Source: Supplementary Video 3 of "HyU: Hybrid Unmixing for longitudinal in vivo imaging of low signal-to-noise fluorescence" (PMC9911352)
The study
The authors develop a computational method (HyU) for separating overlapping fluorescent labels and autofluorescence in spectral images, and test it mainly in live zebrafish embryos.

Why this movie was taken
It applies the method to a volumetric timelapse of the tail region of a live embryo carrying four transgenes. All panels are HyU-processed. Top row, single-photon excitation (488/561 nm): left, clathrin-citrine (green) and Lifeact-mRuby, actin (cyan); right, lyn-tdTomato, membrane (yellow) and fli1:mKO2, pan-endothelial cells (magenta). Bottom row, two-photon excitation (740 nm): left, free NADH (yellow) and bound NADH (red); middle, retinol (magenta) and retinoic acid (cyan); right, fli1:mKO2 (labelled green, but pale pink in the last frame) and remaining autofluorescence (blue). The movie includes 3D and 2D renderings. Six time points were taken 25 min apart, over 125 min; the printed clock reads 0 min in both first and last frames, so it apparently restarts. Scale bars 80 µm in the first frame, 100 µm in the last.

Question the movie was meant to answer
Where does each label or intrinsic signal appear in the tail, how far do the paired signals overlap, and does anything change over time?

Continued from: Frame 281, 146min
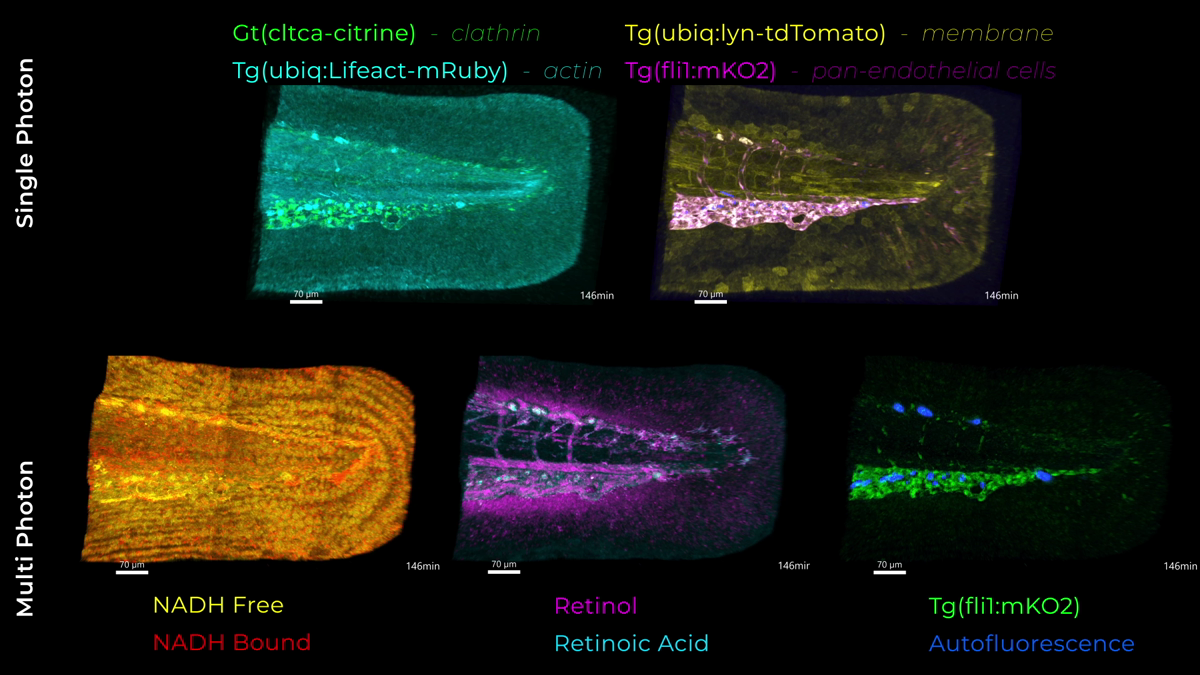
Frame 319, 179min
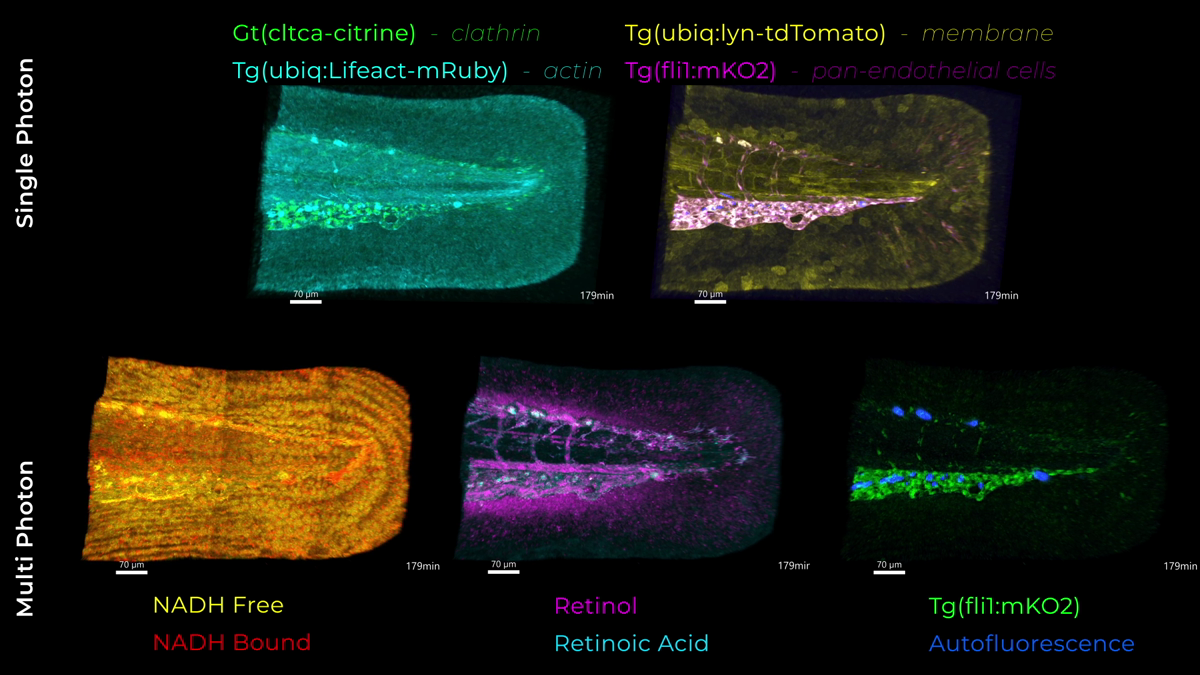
The tail shows no biological change from 146 to 179 min: one acquired volume is held throughout, while the rendered view turns slowly. The fin-fold edge drifts smoothly toward the trunk by about 5–10 µm, farther dorsally than ventrally, and tissue near the fixed ventral edge barely moves. A turning view explains that gradient, so neither fin bending nor shrinkage is needed, and nothing here indicates growth. The movie has now shown five distinct volumes, so the sixth of the stated time points does not appear in this pass.

Endothelium shows no new sprouts or lost branches in fli1:mKO2, clathrin-citrine rings the open plexus loop, and the retinol rungs and oval distal pigment-like cell repeat. Because this is one volume, their sameness is not evidence of persistence.

Free and bound NADH keep the same balance within the interval. Against the first volume, however, displayed free NADH is now about 11% lower and bound NADH more than a quarter higher. That stepwise trend is the clearest change in the tissue signals, although illumination, bleaching or changing unmixing could cause it as well as metabolism.

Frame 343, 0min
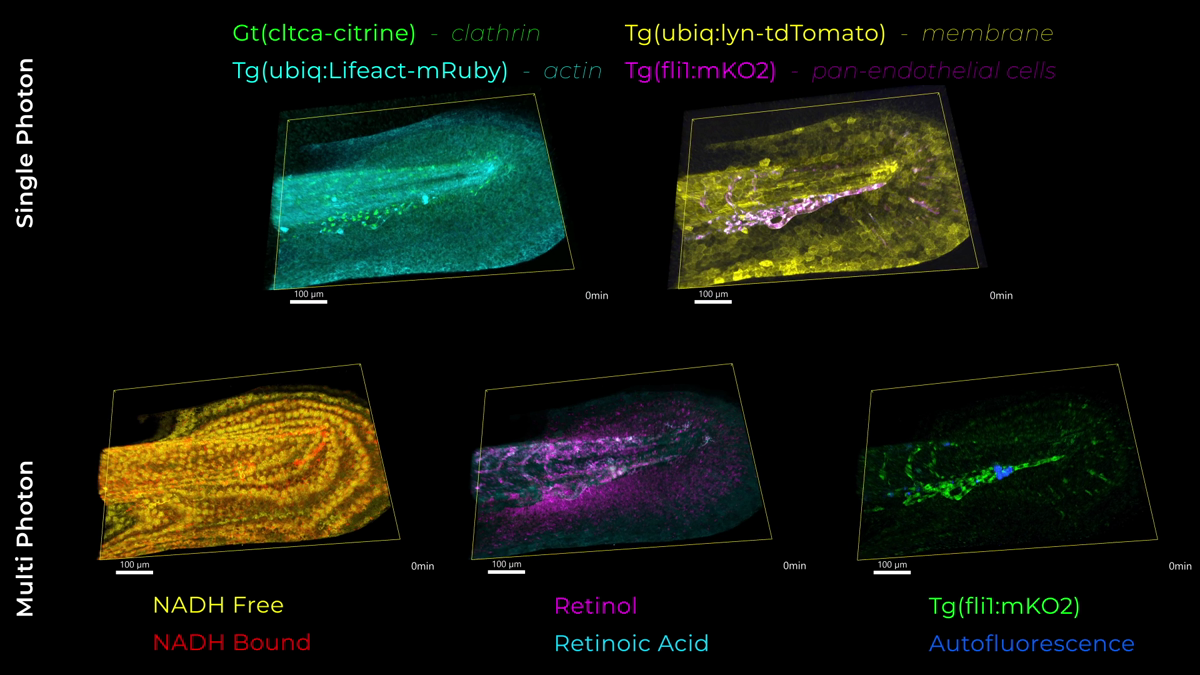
The clock has restarted at 0 min, and the rendering now adds the tail layer by layer through its depth, so tissue that appears here was already present and nothing is growing. The trunk epidermis is sampled first, and the fin-fold skin fills in later because the fin lies deeper than the bulging trunk. NADH bands, each a row of cell-sized spots, join the margin one after another, as expected when each optical plane cuts the sloping epidermis along a contour.

The large pigment-like cell is present before most of the fli1:mKO2 plexus, which then fills around it with clathrin-citrine puncta, so that cell probably lies more superficially than most of the endothelium. A small bound-NADH patch coincides with it, perhaps through spectral leakage. The axial hook gains signal with depth but has no such counterpart. Retinol and retinoic acid form a superficial trunk mesh before diffuse ventral retinol appears, supporting the depth-shift explanation at 108 min.

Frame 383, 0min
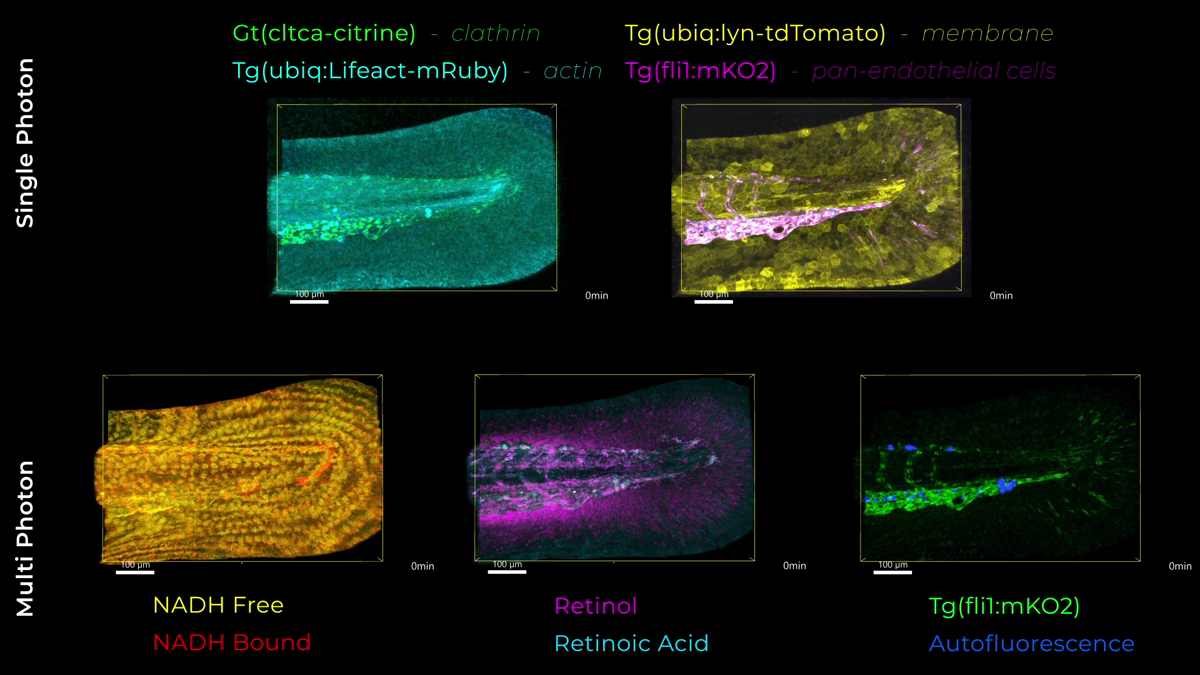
The tail still shows one time point: the layer-by-layer reveal continues inward as the view returns to the side, so its vessels are being uncovered, not built. Endothelial fli1:mKO2 fills from scattered pieces into a dense ventral plexus with its rounded loop. Intersegmental vessels become complete rungs deeper than the first skin layers, and clathrin-citrine puncta join into a mesh within the plexus. Radiating fli1-positive streaks also emerge in the distal fin fold, fitting mesenchymal cells beneath epidermis.

Dorsal autofluorescent clusters strengthen after the large ventral one, supporting the idea that pigment cells lie at several depths. The brightest sit near the tops of intersegmental vessels, where pale retinoid patches also appear, consistent with spectral leakage. Diffuse retinol fills the fin-fold bases ventrally and then dorsally, leaving a darker axial core. The NADH bands extend over the remaining fin skin, while the bound-NADH hook holds its place.

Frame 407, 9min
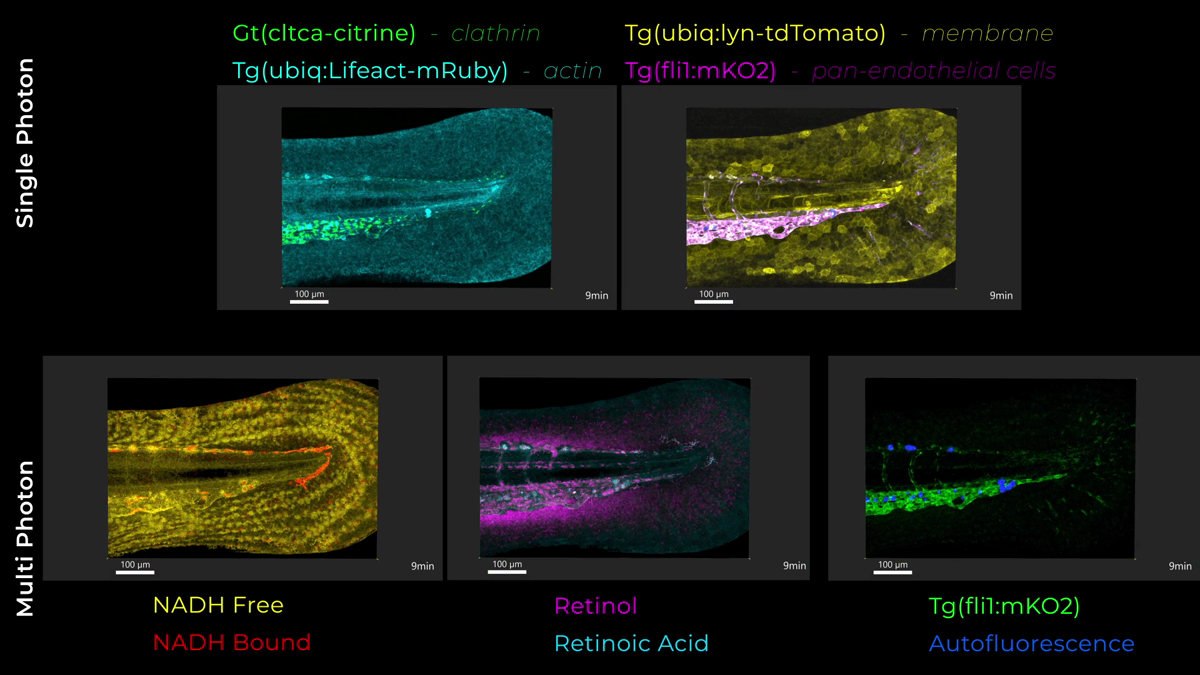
The axial tissues of the tail come into view because the rendering switches to a flat view in which epidermis no longer covers them; the cells have not switched metabolic state. Free NADH still marks rows of fin-fold skin cells, but a dark strip now runs along the trunk, probably part of the notochord, whose large vacuoles leave little cytoplasm.

Bound NADH forms a thin line along the dorsal trunk border as well as the hook at the axial tip, whose ventral end is already forked. The enrichment therefore follows axial borders, and much of the broad signal over the trunk came from skin. Enzyme-rich border cells could explain it, but so could another emitter with a similar spectrum. Bright NADH spots beside the dorsal line match autofluorescent pigment-like cells, supporting leakage.

Vessels and retinol rungs persist. Near 9 min one band of fin skin joins the NADH rows, with added tissue along the axis in all displays and no displacement. The rendered slab has probably gained one optical layer, which is not a new volume or a response of the tissue.

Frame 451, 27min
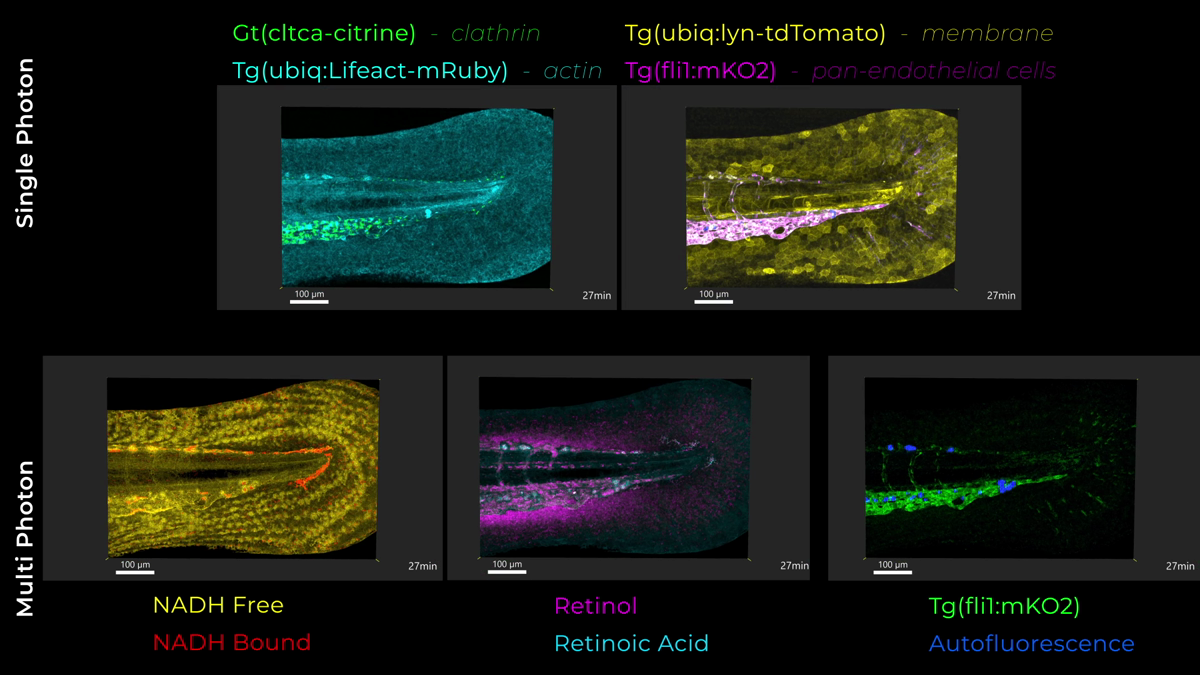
The tail shows no biological change from 9 to 27 min because the flat view is holding one acquired volume, the same one that fills the first 34 min of the earlier pass. No step occurs near 15–18 min. Instead, the rendered view turns very slowly: the distal fin drifts by only a micrometre or two while the proximal trunk stays fixed, so fin bending, growth and tissue drift are not needed to explain it.

That slow turn also makes fin-fold margins and NADH rows look slightly different, and a few fli1-positive spots and a pale branched retinoid strand near the axial tip become more distinct. They are not reshaping here, although the strand's branching suggests the process of a mesenchymal or pigment cell.

The plexus loop, retinol rungs, pigment-like cells, dorsal bound-NADH line and hook repeat, and the balance of free and bound NADH stays level. Lifeact brightens smoothly by several percent within this unchanged volume, so small brightness drifts in this view should not be read as new actin.

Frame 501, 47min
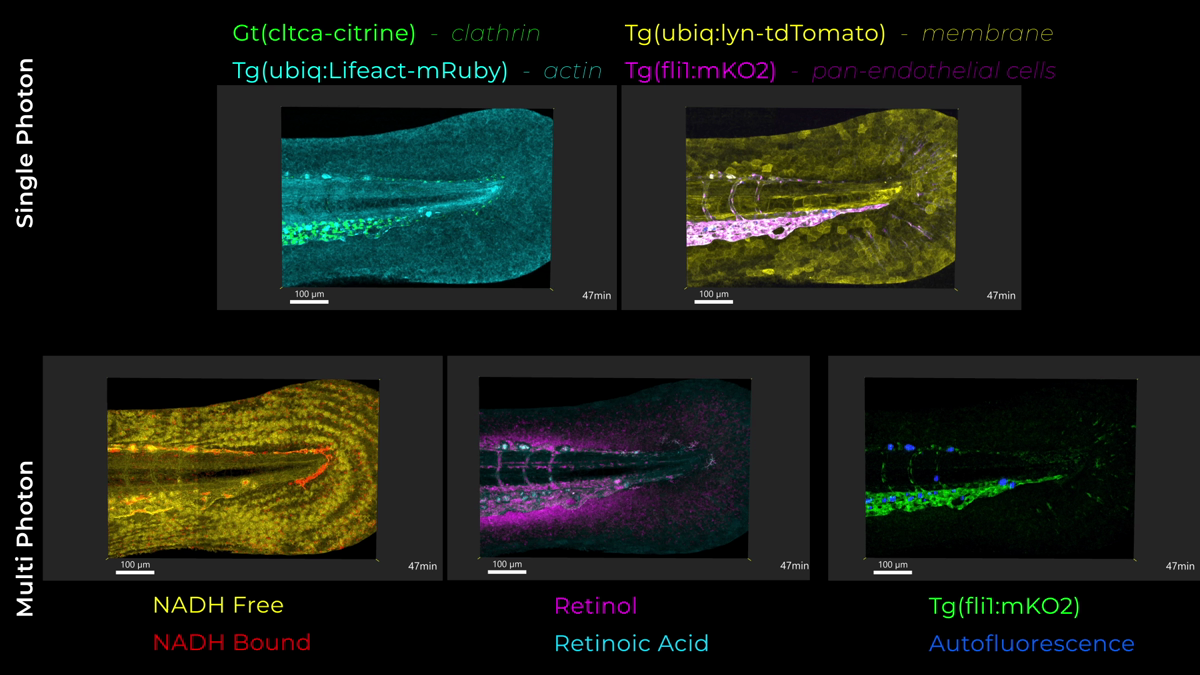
The tail keeps its vascular and axial plan, but pigment-like cells change in one step between 34 and 37 min, then nothing resolvable happens up to 47. The large autofluorescent patch at the tapering end of the plexus becomes smaller and elongated, its Lifeact-bright counterpart shrinks, and a separate spot appears beside an intersegmental vessel just above the plexus. The first pass showed these changes at the same clock time, so this is probably the same pair of volumes replayed, not independent evidence. Pigment-cell reshaping or movement remains possible.

Sampling also shifts: a third intersegmental vessel becomes clear in fli1:mKO2, matched by a fuller retinol rung, while distal fli1-positive spots fade. The lyn-tdTomato signal drops about 7%, probably largely through bleaching.

NADH bands broaden where planes probably cut flatter skin. The bound-NADH lines and hook hold their places, but the overall balance again moves slightly from free toward bound, so the drift seen in the first pass does not depend on its three-dimensional view. Metabolism, light stress and unmixing remain possible causes.

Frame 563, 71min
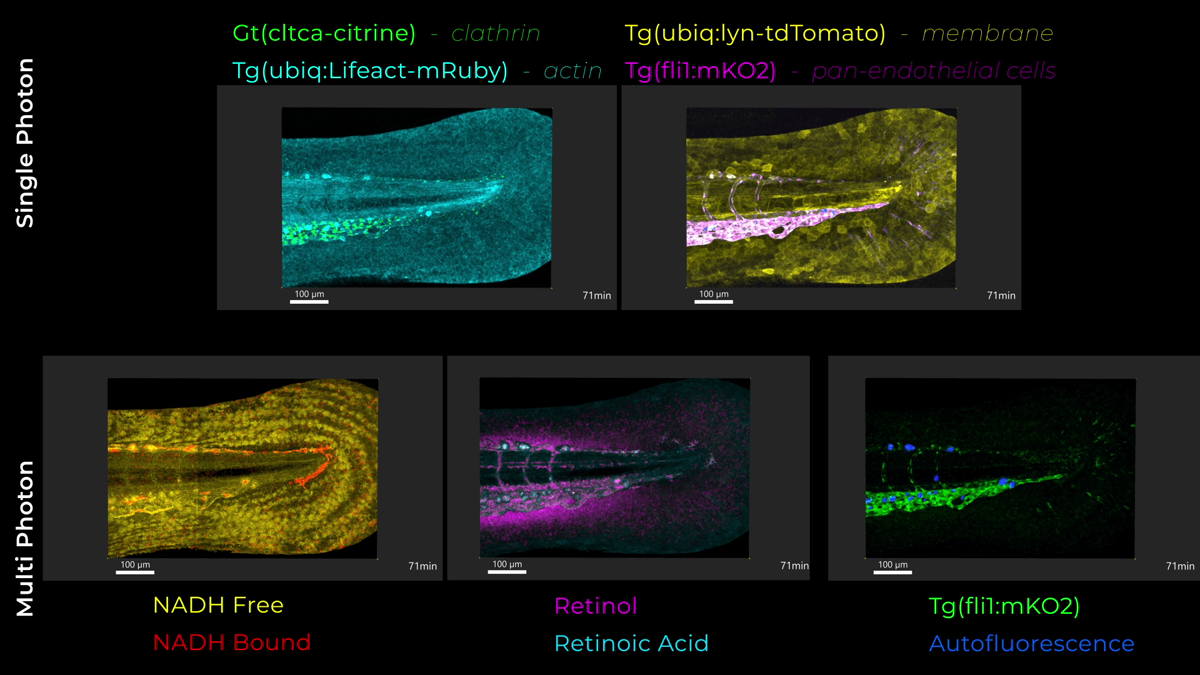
The tail does not change from 47 to 71 min: one acquired volume is held, and the view merely turns slowly. No step occurs near 51–55 min. The fli1-positive streaks on both sides of the axial tip look gradually clearer as the view turns and displayed brightness drifts, while the lyn-tdTomato skin signal over the tail rises by about 5% and does not weaken. A move beneath the epidermis, new fli1 expression and migration are therefore all unsupported here.

The streaks are probably mesenchymal cells. In zebrafish fin folds such cells migrate along collagen-containing actinotrichia fibrils [PMC5805328], which would explain their radial orientation.

The autofluorescent spot beside the intersegmental vessel, the elongated distal patch, plexus loop, retinol rungs and bound-NADH hook all repeat. Because no second volume is shown, this does not indicate that the pigment-like cells are settled. The level balance of free and bound NADH across the interval again places its shift between volumes.

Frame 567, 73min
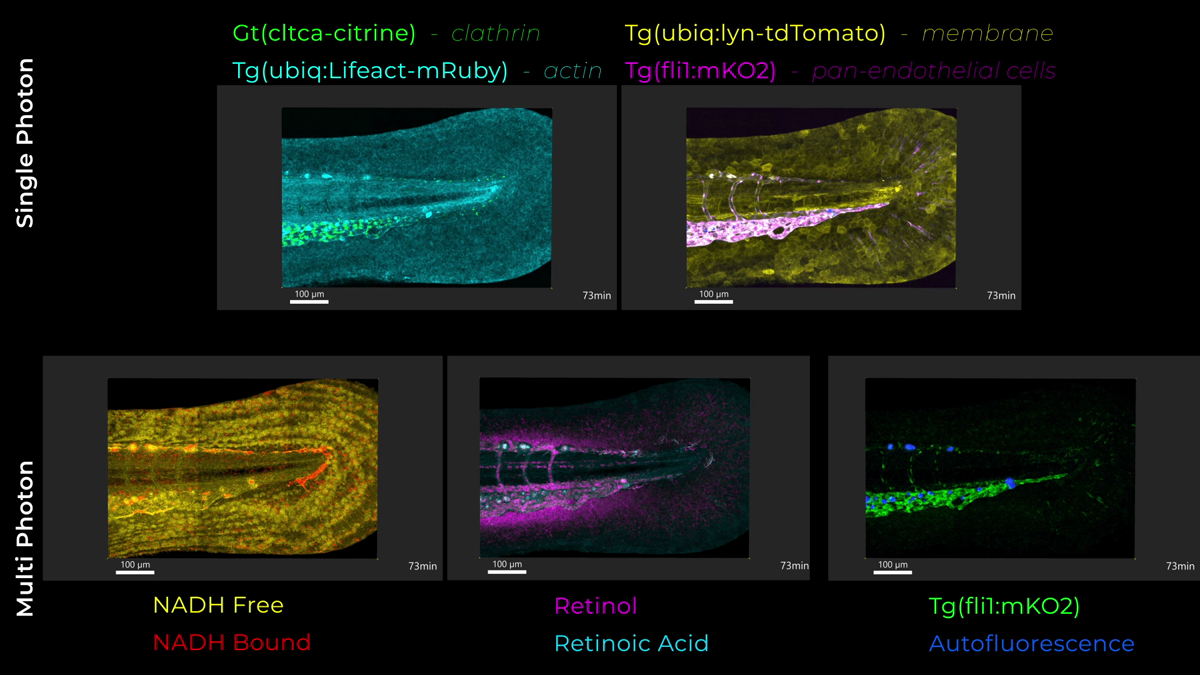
The tail keeps its vessel plan as the display steps to another volume, and the clearest change is again in pigment-like cells. The autofluorescent spot beside an intersegmental vessel disappears, and the distal patch becomes compact and angular. The first pass showed the same change at this clock time, so it is probably a replay that adds no independent evidence for either cell movement or depth shift.

The flat view adds detail at the axial tip. The bound-NADH hook was already forked ventrally in earlier volumes; it now shows more fine twigs, and a pale branched retinoid strand in the dorsal fin fold persists. Branched mesenchymal or pigment cells could explain both, but whether processes extended or entered focus is unclear.

Scattered bound-NADH spots increase over the fin and trunk, and the overall balance moves further toward bound, most clearly in the trunk. This continues the stepwise trend of the first pass. The lyn-tdTomato signal drops about 9% in the same step. NADH and retinoid displays change just before the others, probably because the displays step separately, so this order does not show metabolism leading cell behaviour.

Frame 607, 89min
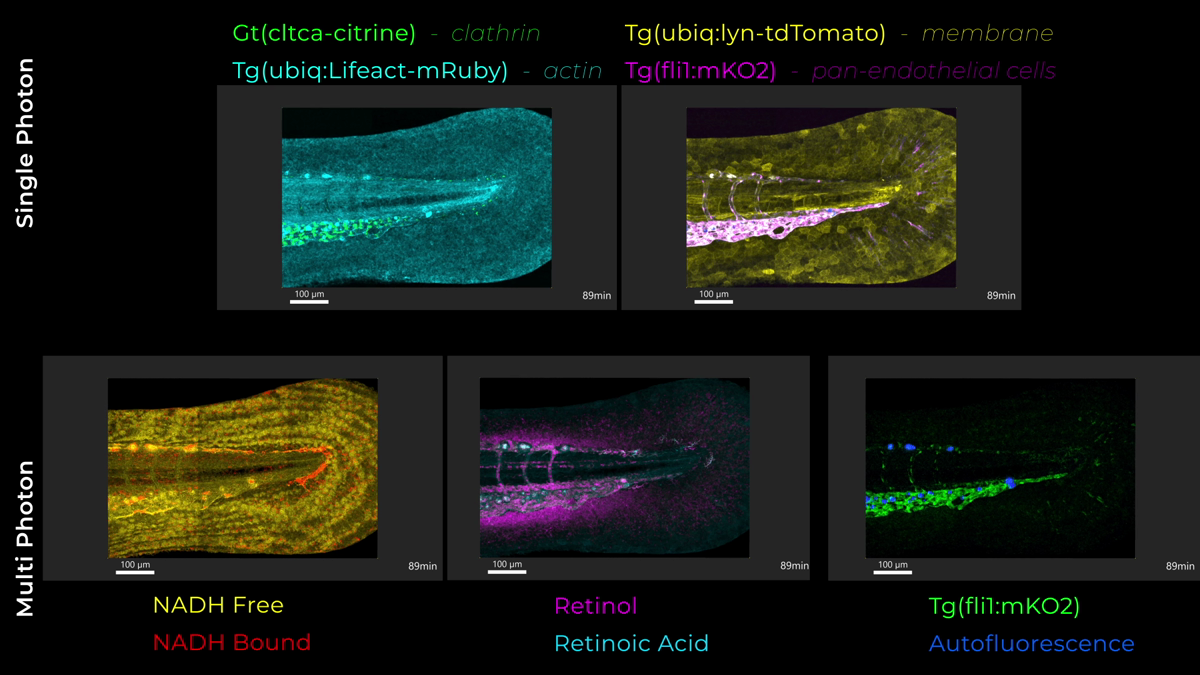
The tail shows no resolvable biological change from 73 to 89 min. The plexus loop, retinol rungs, branched bound-NADH hook and angular distal pigment-like patch all stay put, and individual clathrin-citrine puncta repeat, so one volume is being held, as in the first pass. NADH rows shift very slightly as the rendered view turns, and the balance of free and bound NADH stays level.

The held view does refine overlap. Endothelial fli1:mKO2 continues along the plexus's tapering end, but clathrin-citrine falls nearly to nothing before it, even allowing for the smaller fli1-positive area. Endocytic activity may therefore be concentrated in the wider, more proximal venous endothelium, although thinner tissue would also give less signal. At the axial tip, Lifeact and lyn-tdTomato are bright close to the bound-NADH hook, which suggests densely packed cells there. Density alone should raise free NADH too, yet bound NADH stands out, so a local metabolic difference or another emitter remains possible.

